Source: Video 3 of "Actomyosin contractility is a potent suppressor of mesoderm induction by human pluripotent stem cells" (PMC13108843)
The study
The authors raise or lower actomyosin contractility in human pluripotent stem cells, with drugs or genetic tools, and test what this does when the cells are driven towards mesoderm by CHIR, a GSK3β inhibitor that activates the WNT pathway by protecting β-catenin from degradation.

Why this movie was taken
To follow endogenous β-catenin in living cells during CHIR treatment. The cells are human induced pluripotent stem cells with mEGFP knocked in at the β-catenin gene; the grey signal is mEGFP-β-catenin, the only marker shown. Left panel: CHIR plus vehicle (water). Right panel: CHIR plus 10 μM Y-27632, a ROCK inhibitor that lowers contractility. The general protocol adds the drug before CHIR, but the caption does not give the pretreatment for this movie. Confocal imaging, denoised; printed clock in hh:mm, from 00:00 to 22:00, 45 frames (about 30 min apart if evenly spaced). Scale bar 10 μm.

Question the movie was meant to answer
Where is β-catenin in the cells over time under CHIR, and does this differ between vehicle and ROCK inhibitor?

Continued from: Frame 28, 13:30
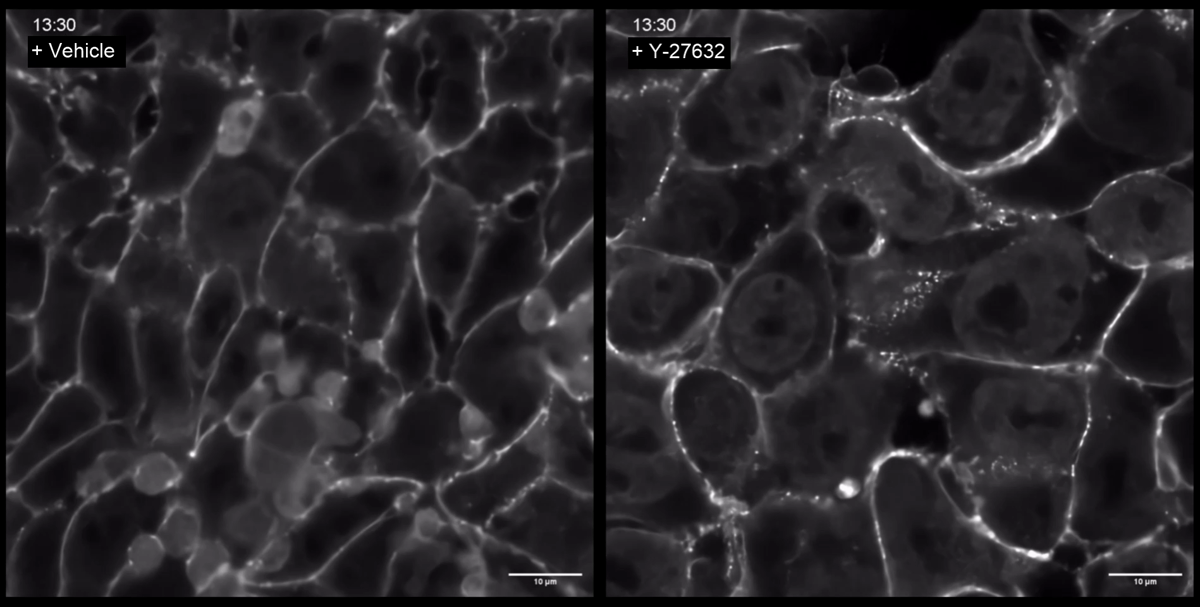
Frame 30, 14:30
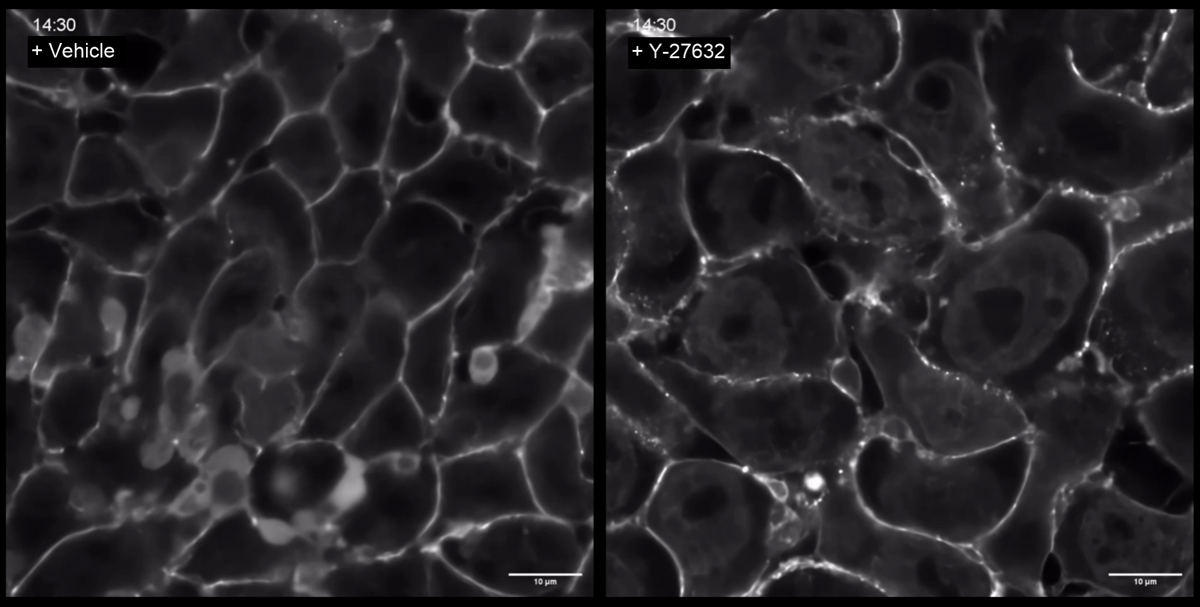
Nuclear β-catenin stays elevated under Y-27632 but does not clearly rise further. The large right-centre nucleus remains brighter than its surrounding cytoplasm at 14:00 and 14:30, with a sharp outline and a large dark probable nucleolus. Several neighbours show a weaker excess, while others are nearly even. This persistence supports continued import or retention, whereas most vehicle nuclei remain dark or barely visible.

Low-ROCK cells continue to reshape and rejoin. The cell-free space along the upper edge shrinks by 14:00 and is covered by 14:30, while small gaps and membrane loops form around a multicellular contact near the centre.

Vehicle death remains concentrated low in the sheet. A bright mass with dark holes at 14:00 gives way to fragments around a dark, rounded space by 14:30, possibly an engulfment vacuole or a cavity left by a dying cell. Surrounding junctions are again mostly smooth, so the beading I noted at 13:30 was not lasting junction loss.

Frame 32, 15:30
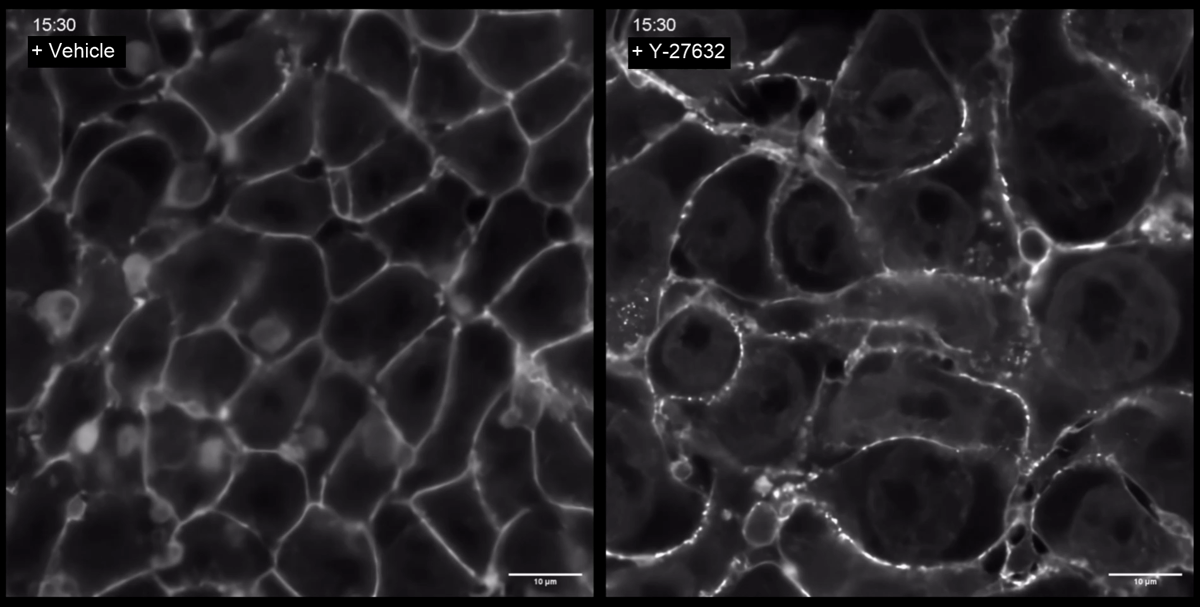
Vehicle cells largely keep their sheet while dying material is cleared or moves out of the plane. By 15:00 the dark rounded space and its bright fragments low in the sheet are replaced by cells meeting at smooth, continuous junctions, so death there left no lasting hole. Elsewhere the sheet is less complete: several small dark spaces persist between upper-left cells at 15:00 and 15:30, probably local gaps, although vacuoles or an uneven section could look the same. Smaller, dimmer bodies remain, some inside cell outlines, where neighbours may have engulfed them, though they could lie above or below. A ragged bright patch at a right-hand contact at 15:30 suggests death or debris persists there. Vehicle nuclei remain mostly as dark as their cytoplasm, or darker.

Under Y-27632, nuclear β-catenin appears to have plateaued: the large right-centre nucleus stays visible, and several neighbours show slight excess, unevenly. At left-centre, a small cell is now round within a beaded junctional ring, yet has a distinct nucleus and dark probable nucleolus, so rounding here need not mean mitosis. Multistranded contacts with loops and gaps form at new sites, consistent with overlapping, loosely anchored edges being remade.

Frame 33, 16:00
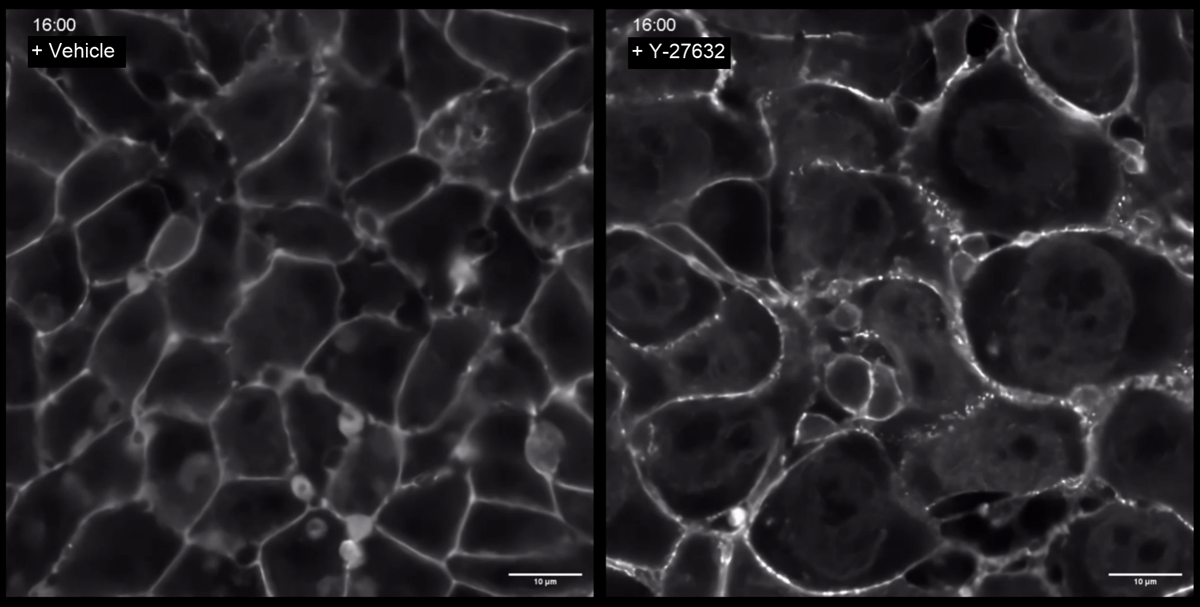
The Y-27632 cells keep β-catenin in their nuclei while their contacts are rebuilt around them. The large right-centre cell and its upper neighbour can still be matched, though both have shifted together by several micrometres, so part of the apparent rearrangement is probably drift or sheet movement. The right-centre nucleus remains brighter than its cytoplasm, with several dark probable nucleoli. That excess over a notably dark cytoplasm supports import or retention in the nucleus rather than a general rise, but it is not clearly higher than before.

At the three-cell corner beside it, one β-catenin-lined loop gives way to two small compartments, probably folded or overlapping edges. Similar hollow profiles cluster near the centre, and a threaded gap lies low in the sheet. Their dim interiors fit blebs or protrusions cut in cross-section better than condensed dying cells.

Vehicle junctions stay mostly smooth and nuclei largely dark. Bright bodies now sit at several lower contacts, and one upper cell has patchy, vesicle-like signal, possibly a dying cell or engulfed debris.

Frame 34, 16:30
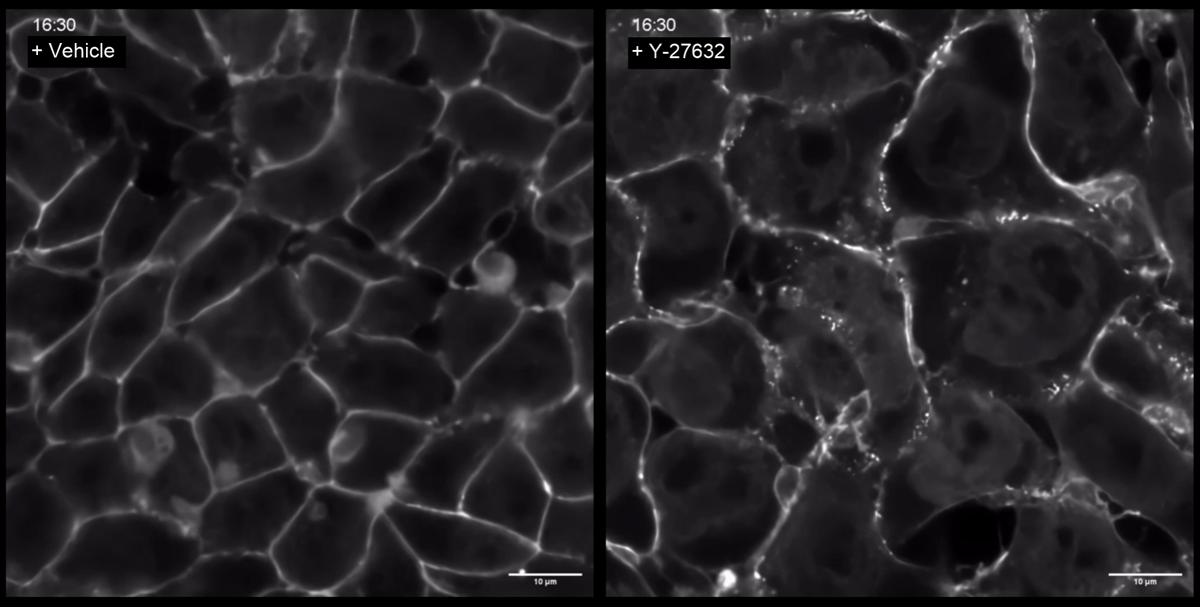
The Y-27632 cells are remaking their contacts within half an hour, while nuclear β-catenin stays about level. The large right-centre cell changes from a smooth oval to an angular outline. Its left edge becomes a nearly straight, doubled line, while the upper and lower edges break into short stretches and puncta. This fits cadherin–catenin clusters regrouping under uneven local pull, though a tilted contact or a focal shift could also hide parts of an edge. Its nucleus becomes more indented but still exceeds the dark cytoplasm around its probable nucleoli, so retention survives the shape change.

The two corner compartments give way to a tapering wedge, probably a thin process between neighbours, and the central hollow profiles are replaced by folded contacts. Such quick turnover supports transient protrusions or overlaps over dying cells.

Vehicle cells also shift, with many now elongated, but keep mostly smooth junctions and largely dark nuclei. Fewer bright bodies remain low in the sheet, some within cell outlines, while dark spaces at upper left suggest local gaps or an uneven section.

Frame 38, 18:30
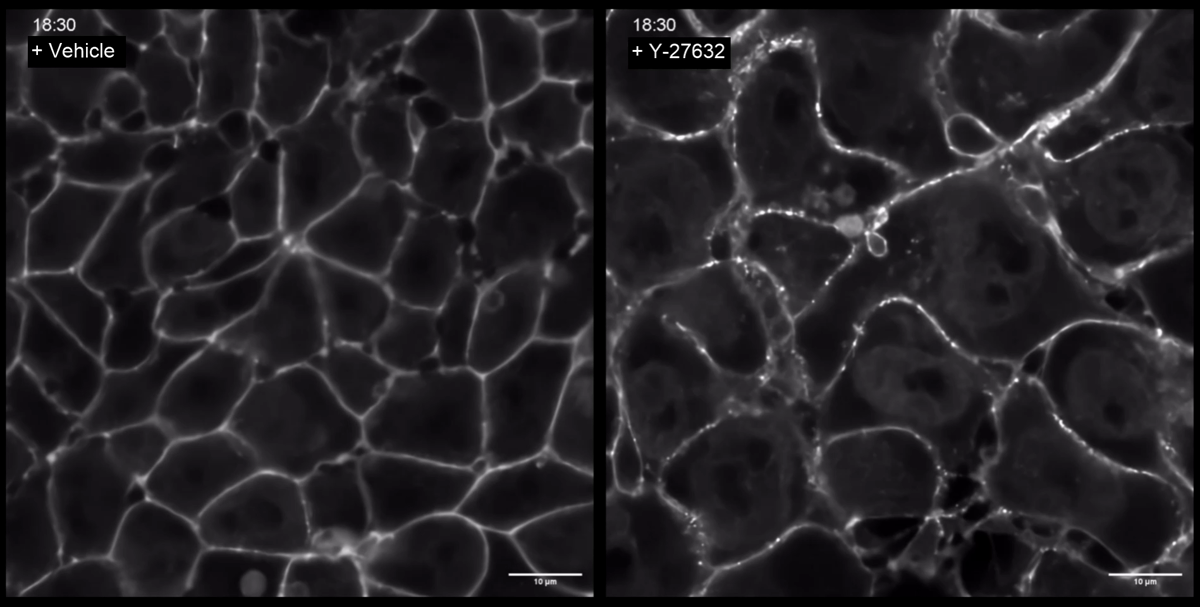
Low-ROCK cells can consolidate long junctions even while nearby contacts stay unsettled. The large right-centre Y-27632 cell remains traceable: its upper contact changes from a partly punctate edge into a nearly continuous line by 17:00 and keeps strong β-catenin through 18:30. Loops persist around its corners, and the lower gap enlarges by 17:30, then fills with a mesh of membrane threads. Cadherin–catenin clusters probably merge where edges stay apposed, so low contractility seems to make junction repair uneven rather than prevent it.

That cell's nuclear excess becomes less sharply bounded after 17:00 as the cytoplasm around the nucleus looks brighter, although focus could contribute. Clear nuclei in its lower and right-hand neighbours argue against a sheet-wide loss of nuclear β-catenin.

Vehicle cells are becoming more closely packed, with cell outlines averaging about a fifth smaller than in the first hours, though a more apical section could add to this. Their nuclei remain largely dark, and dark spaces up to about 9 μm wide persist between upper cells. Two compact bodies and a diffusely bright round cell at 17:30 give way to remnants, consistent with continued death and clearance. By 18:30 several vehicle cells meet at one bright vertex, a rosette-like arrangement that could reflect neighbour exchange or closure after extrusion.

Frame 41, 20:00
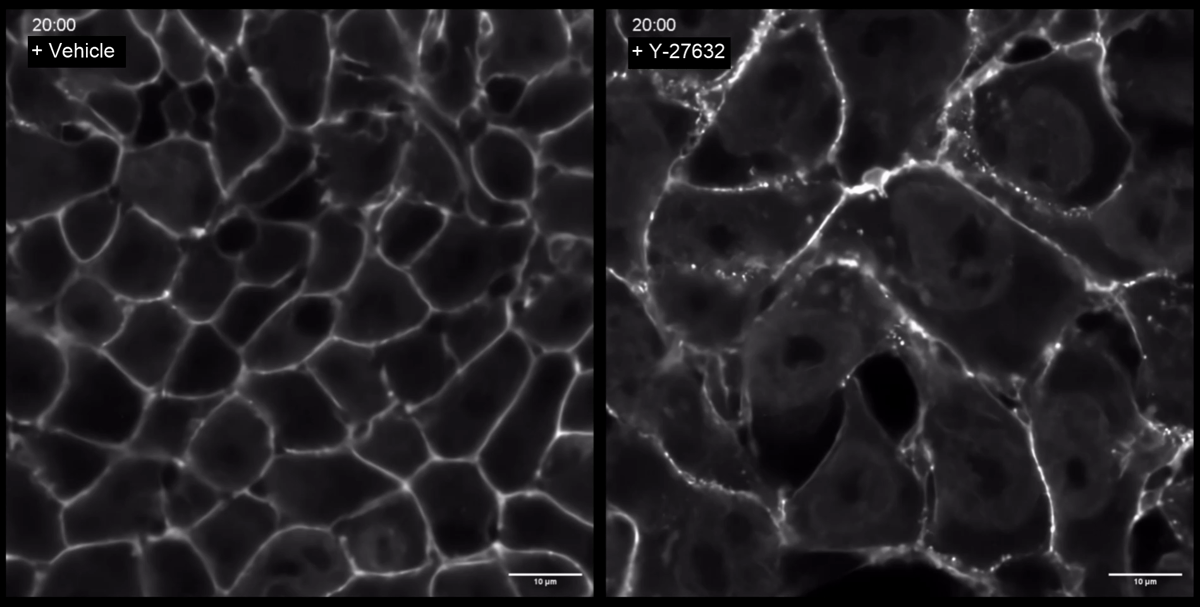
The low-ROCK cells are strengthening one junction while others part, so weak contractility still looks like uneven contact repair. The large right-centre Y-27632 cell keeps its upper contact, which condenses into a short, very bright stretch by 19:30, while its left contact becomes a straight, nearly continuous line by 20:00. Cadherin–catenin clusters have probably merged there, though overlapping membranes could add signal. Below, dark spaces flank a tapering cell at 20:00, still attached at its tip. The right-hand one is as dark as cell-free space, about 9 μm across, so neighbours have probably pulled back around one remaining adhesion. The left-hand one keeps a faint haze and may be partly a thin or out-of-plane part of a cell.

The right-centre cell's nucleus is sharply outlined again at 20:00, nearly twice as bright as its cytoplasm, so the blurring I noted after 17:00 was probably focus rather than lost nuclear β-catenin. Several neighbours also show nuclear excess, with no clear sheet-wide rise.

The vehicle rosette is gone by 19:00 and smooth junctions persist, favouring brief rearrangement. Vehicle nuclei stay mostly dark. A bright, round body within a lower cell at 19:30 is dimmer and less distinct at 20:00 inside an intact outline, which could be engulfed material being cleared or a shift in focus.

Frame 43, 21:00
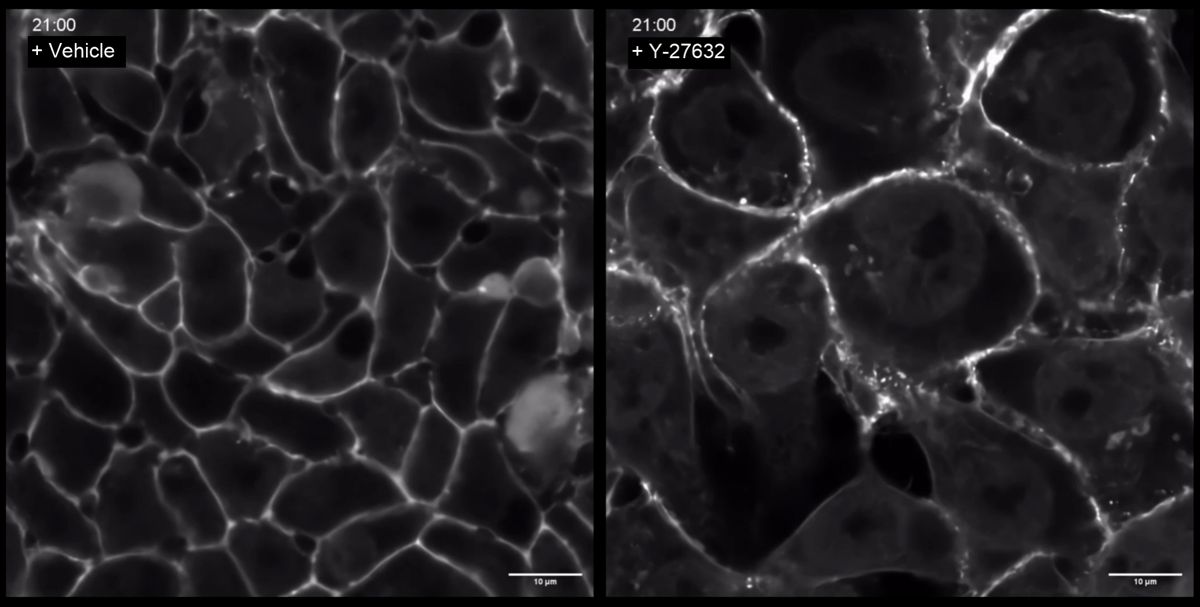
Under low ROCK, the large right-centre cell shows that its strongest junction is still labile. The very bright upper contact spreads by 20:30 into a broad patch of β-catenin puncta between two lines, then becomes one long, thick arc by 21:00 as the cell rounds. The brightness I credited mainly to merged clusters at 20:00 was therefore probably in part folded or tilted membrane. Its lower edge is now a field of puncta, so assembly and disruption continue around one cell.

Its nucleus remains at least one and a half times as bright as its cytoplasm, around large probable nucleoli, with no gain. Small puncta beside the nucleus could be internalised cadherin–catenin complexes. The lower right space narrows to about half at 20:30 and widens again by 21:00, when the hazy dark area to its left is at its largest, so adhesion there is still failing as the tapering cell broadens below.

In vehicle, death or extrusion appears to flare: diffusely bright cells at 20:30 are followed by several rounded bodies and a large, lobed mass at 21:00. Most surrounding junctions stay continuous and nuclei stay dark, so this brightness is unlikely to be WNT activation.

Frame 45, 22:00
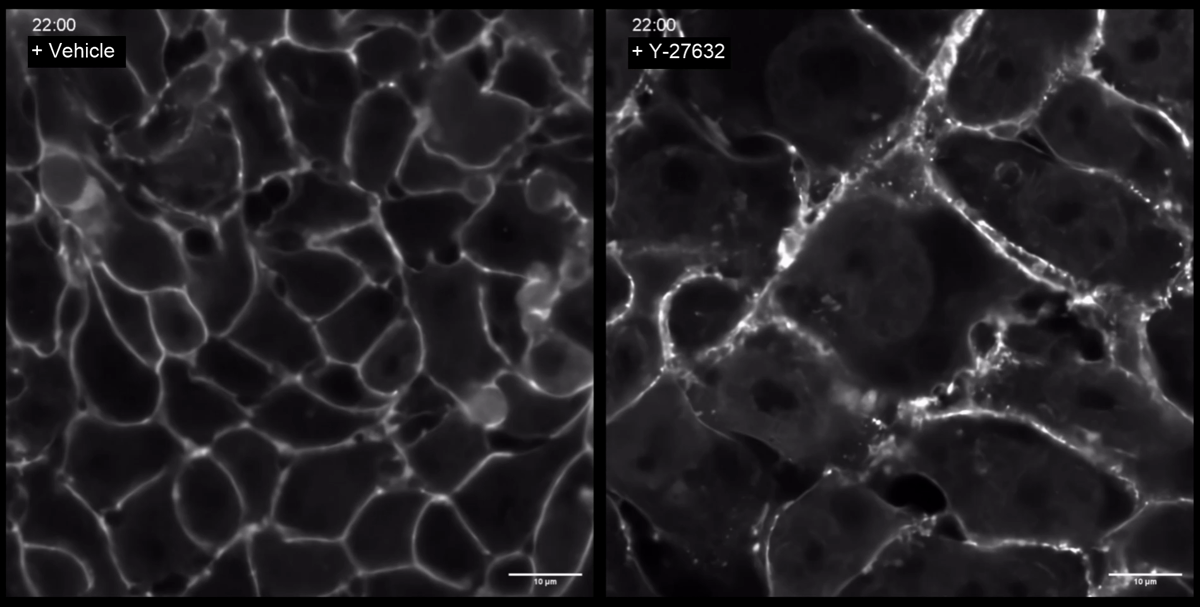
At the end of the movie, low-ROCK cells still turn over strong contacts within half an hour. The right-centre cell's long arc gives way at its left end to a field of β-catenin puncta by 21:30. By 22:00 it joins a nearly straight, multistranded seam with small holes and a bright clump, and the cell is angular again, suggesting uneven local pull, re-adhesion and overlapping membranes. The larger lower space mostly fills by 21:30, a bright body appears inside the space to its right, and a meshwork with small gaps forms by 22:00.

That cell's nucleus keeps its excess, about twice its darkest cytoplasm, although both are dimmer than at 13:30. The clumps beside it persist, so they are probably internal. Y-27632 cells are much broader than vehicle cells, which are now packed with outlines about a quarter smaller than at the start, and flattening could make low-ROCK nuclei easier to section.

In vehicle, the lobed mass is succeeded by a large, diffusely bright round cell at 21:30, then smaller bodies, fitting swelling death or engulfment. Junctions stay mostly continuous, though small dark spaces remain between some cells, and nuclei stay largely dark, so the conditions still differ, without showing whether transcription does.

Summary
Β-catenin links cadherins to actomyosin at junctions, and its free pool carries the WNT signal. At 00:00 mEGFP-β-catenin is almost entirely junctional in both conditions, although Y-27632 junctions are already more punctate. Under CHIR the diffuse pool then rises at nearly the same pace in both sheets and stops rising at about 04:00–04:30, as expected when degradation is blocked. What differs is distribution. Many Y-27632 nuclei stand out by 03:00–06:00, the clearest about twice as bright as their cytoplasm. The excess becomes patchy around 07:30–10:00, is widespread again by 13:30 and persists in many cells to the end, dimming late along with the cytoplasm. Most vehicle nuclei stay as dark as their cytoplasm, or darker.

Vehicle cells keep mostly continuous junctions and pack more tightly after about 16:00, with small dark spaces between some cells. Bright cells and fragments, probably dying, appear from 04:00, peak at 13:30–14:30 and recur to the end. Y-27632 cells stay broad and keep remaking their contacts, with puncta, loops and gaps beside long continuous stretches.

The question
Partly answered. Under CHIR with vehicle, β-catenin stays mainly junctional, with a cytoplasmic haze and little nuclear excess. With Y-27632 it is also junctional, but unevenly, and more cells show nuclear β-catenin, without a clearly faster or much larger rise in the free pool. The frame at 00:00 gives the shared start, 03:00 the matched rise, 06:00 and 13:30 the clear contrast, 08:30 the patchy interval, and 19:00 and 22:00 its persistence.

The movie does not establish the cause. It shows one field per condition, without a nuclear marker, a no-CHIR control or a transcriptional readout, and matching display scales are not stated. Broad, flat cells are easier to section through the nucleus, and their thin cytoplasm can look darker. In the paper's no-CHIR movie (Video 2), Y-27632 junctions look about as even as vehicle over 14 hours, while the Rho activator CN03 beads them. So low contractility alone may not explain the puncta here; CHIR, density or imaging depth may matter.

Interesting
1. Y-27632 nuclei are strikingly broad; the right-centre one at 13:30 spans nearly 20 μm. Flattening might favour β-catenin import, or simply expose nuclei to the section. I am confident of the breadth, not of its effect. Confining cells on micropatterns, with z-stacks and a nuclear marker, would separate these.

2. Diffusely bright, rounded bodies recur in vehicle (04:00, 13:30, 22:00) but seem fewer under Y-27632. CHIR can kill pluripotent cells in a dose- and cell-cycle-dependent way [PMC5989659], and in the paper's Video 1 the clusters of rounded, dying-looking cells seen under CHIR are largely absent with the cell-death inhibitor Q-VD-OPH. ROCK inhibition may protect cells within the sheet, or make dying cells bleb less, since caspase-cleaved ROCK1 drives that blebbing [PMC8087448]. I am fairly sure that cells die, less sure of the difference. A caspase reporter in both conditions would test it.

3. β-catenin puncta lie along contacts and sometimes near nuclei (16:30, 22:00) in Y-27632 cells. They could be internalised cadherin complexes that feed the free pool, or tilted membranes. I am unsure. Photoconvertible β-catenin, E-cadherin and endosome markers, and blocked endocytosis would help.

